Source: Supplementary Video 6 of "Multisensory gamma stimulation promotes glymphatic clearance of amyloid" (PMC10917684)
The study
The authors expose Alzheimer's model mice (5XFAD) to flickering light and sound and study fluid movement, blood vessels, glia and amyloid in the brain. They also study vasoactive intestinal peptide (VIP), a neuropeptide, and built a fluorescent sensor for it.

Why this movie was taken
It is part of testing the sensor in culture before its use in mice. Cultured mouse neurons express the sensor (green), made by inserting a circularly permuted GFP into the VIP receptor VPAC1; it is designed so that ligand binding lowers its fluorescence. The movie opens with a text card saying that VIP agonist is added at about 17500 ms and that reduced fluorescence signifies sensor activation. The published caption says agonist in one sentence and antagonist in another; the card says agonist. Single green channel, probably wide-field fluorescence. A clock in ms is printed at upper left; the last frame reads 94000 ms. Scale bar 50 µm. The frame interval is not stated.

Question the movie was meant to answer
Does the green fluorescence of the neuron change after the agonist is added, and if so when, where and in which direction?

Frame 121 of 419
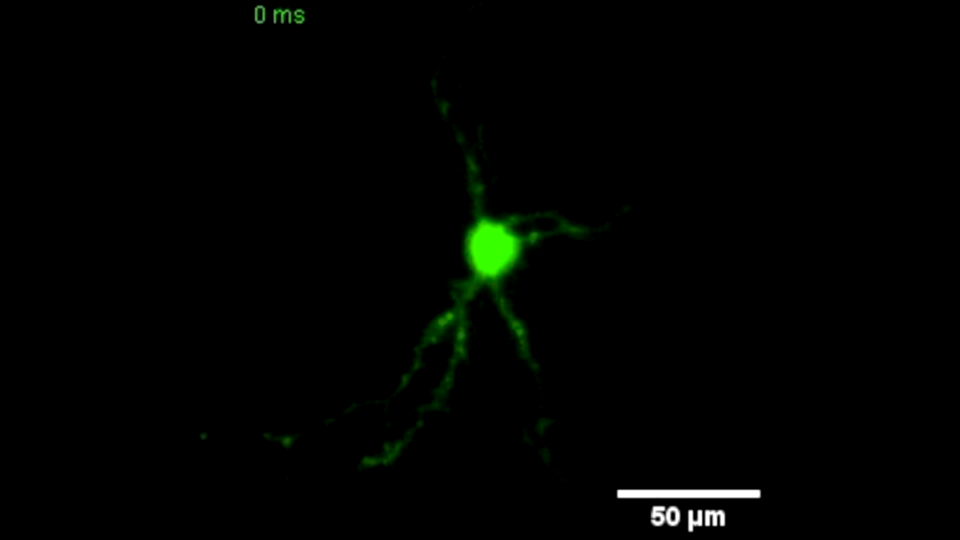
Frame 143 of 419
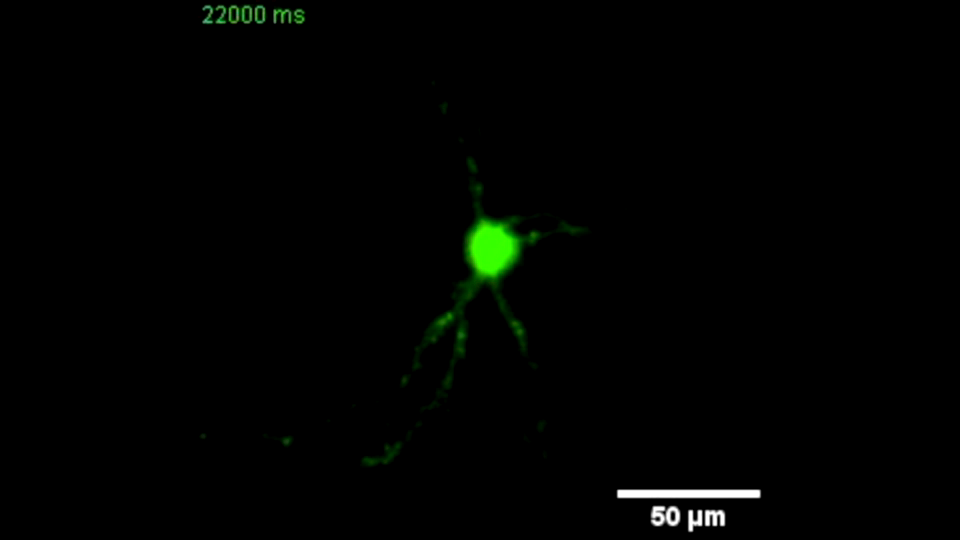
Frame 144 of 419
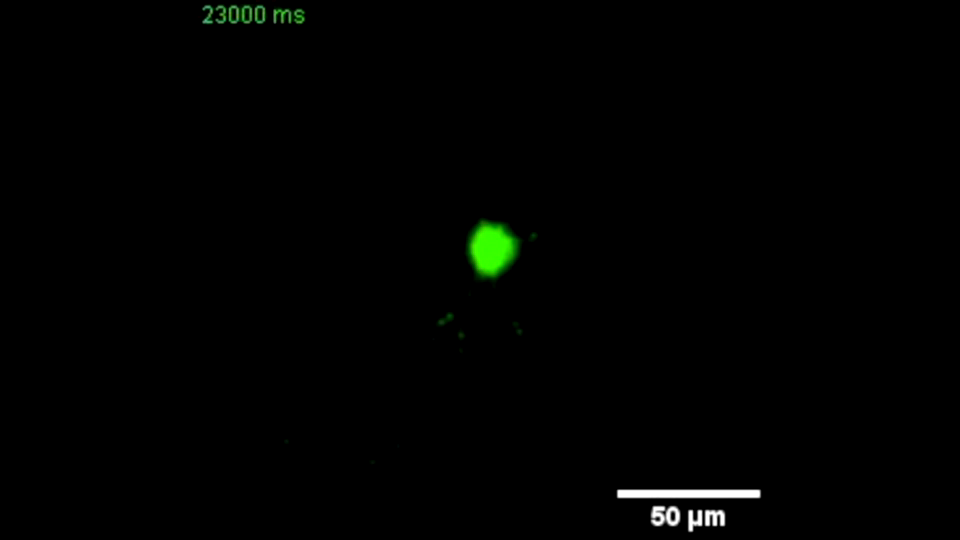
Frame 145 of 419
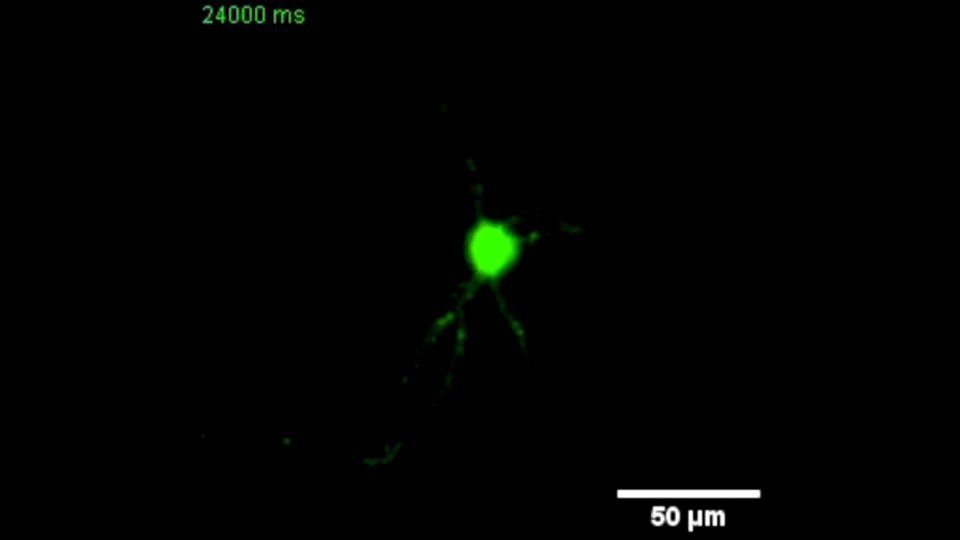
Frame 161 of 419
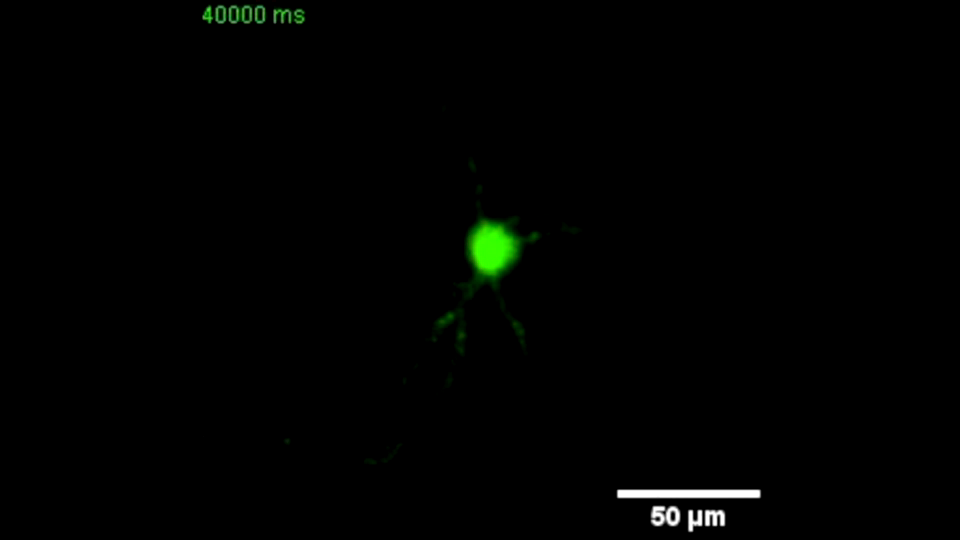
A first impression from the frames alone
The first post-addition drop and rebound take equal absolute amounts from bright and dim parts, so they are probably not ligand binding. Seen: neurites step down at 18000 ms, nearly vanish for one frame at 23000 ms, return at 24000 ms and reappear far along the arbor by 32000 ms. Bright and dim parts lose similar absolute signal, with no wave along the arbor. Known: VIP binds VPAC1 with nanomolar affinity, so reversal within a second with ligand still present is unlikely. Inference: a shared background changed during the addition. Counting this drop as activation would date the response about 10 s early and exaggerate it in thin processes.

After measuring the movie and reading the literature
Early dimming in sensor movie is mostly artefact
In one movie of one neuron, the picture first darkens by nearly the same amount everywhere around the time the peptide is added, as if a constant were taken off each pixel; the sensor's own large dimming starts about 10 seconds later and roughly follows the curve the authors published.

What cannot be tested comes first: the background is clipped to black, there is no vehicle addition to neurons, and this is one neuron in one movie.

A sensor that dims on binding should lose light in proportion to how much sensor each part carries: many grey levels in a thick bright dendrite, few in a thin one. I fitted each frame as a gain times the pre-addition image plus an offset.

From 18 to 28 s the gain over unclipped pixels stays at 0.97-1.02 while the offset falls to -15, plunges to -65 for the single frame at 23 s, and climbs back to about -18. A pure shift beats pure scaling in 11 of 11 frames; simulated proportional loss of the same size would give a gain of 0.43 at 23 s. Five of five neurite regions share the time course. Thin processes vanish because they had less than 65 levels to lose. The first reader's observation is confirmed.

The same fit detects the real response. From 29-31 s the gain falls smoothly to 0.50 at 94 s.

Some measurements go against a perfectly equal loss. In outer neurites the gain at 23 s is 0.82-0.87. A simulated shift clipped at black gives 0.85-0.95, so clipping explains much of this but leaves a few per cent. The offset also never returns to zero. A small proportional loss, from the sensor or from the lamp, may be mixed in.

Extended Data Fig. 11h shows the same neuron and 11j its trace. All 19 hand-read points lie within 0.05 of the gain, though 18 lie below it, by about 0.04 between 25 and 43 s. The trace has no deep notch at 23 s; it has a small bump, a step of a few per cent, and a steep fall from about 28 s. So the main published response is not dated early, and the deep early darkening belongs to the movie. The arrow in 11j lies at about 23.4 s, on the dip; the movie's card says about 17.5 s. The dip probably accompanies the addition (inference).

The cause is untested: less stray or medium light, an overshooting background correction, or a lamp or absorption change of a few per cent magnified by a high black level.

Background errors of this kind are well known, and subtracting cell-free regions is routine in similar work. What is left is a caution for reading timing, or the loss of thin processes, from this movie. Raw frames from 17 to 31 s and a matched vehicle addition would settle it.

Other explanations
1. All of the drop is fast reversible binding. For: starts near the card's 17.5 s, in the sensor's direction. Against: simulated proportional loss gives gain 0.43 at 23 s, observed 0.97; recovery within seconds with ligand present is unlikely (established knowledge: high-affinity binding). 3%.

2. Small multiplicative change (lamp, exposure, absorption by the drop) magnified by a high black level: a loss of about 3% with a pedestal near 2000 display levels would give the observed fit. For: gain 0.03-0.08 below the clipping control at 23 s in some sets. Still an artefact. About 30%, inside the 90%.

3. Fall in stray or medium light. Fits gain near 1. About 40%, inside the 90%.

4. Over-subtraction of a background that rose. The bump of about 1% in 11j at 23 s fits, but it also fits an over-corrected fall. About 20%, inside the 90%.

5. Defocus or movement. Shift below 0.6 px; a brief defocus could lower gain in thin processes by a few per cent but not give an equal loss of 65 levels. 4%.

6. Encoding fault. Could explain one frame, not the graded course from 18 to 28 s. 3%.

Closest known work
PMC10917684 (source, opened): Extended Data Fig. 11h,j plots the same neuron's response without the deep dip and does not discuss it.

PMC10399118 (opened in passages, nearest outside paper): GRAB NPY sensor in cultured neurons; two background ROIs per video are used before dF/F. Same kind of experiment and the routine guard against this error; no additive dip in the passages read.

PMC7322130 (opened in passages): background-subtraction error with CCD cameras distorts calcium values. Same principle, different dye, not an addition transient.

PMC7899518 (abstract only): stray light offsets and clipping in multiphoton imaging.

Left as new: only the statement that this particular movie shows such a shift. No new biology.

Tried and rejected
Direct background reading: impossible, clipped to black. Low outer-neurite gain at 23 s: a censored fit left it at 0.82-0.87; a simulated clipped pure shift reproduces most of it (0.85-0.95), not all. Leak of the offset into 11j as the reason 11j lies below the gain: rejected, correlation of the difference with offset is -0.08 over 19 points. First reader's concern that the response is dated about 10 s early: true of viewing the movie; the steep fall in the published trace starts at about 28 s.

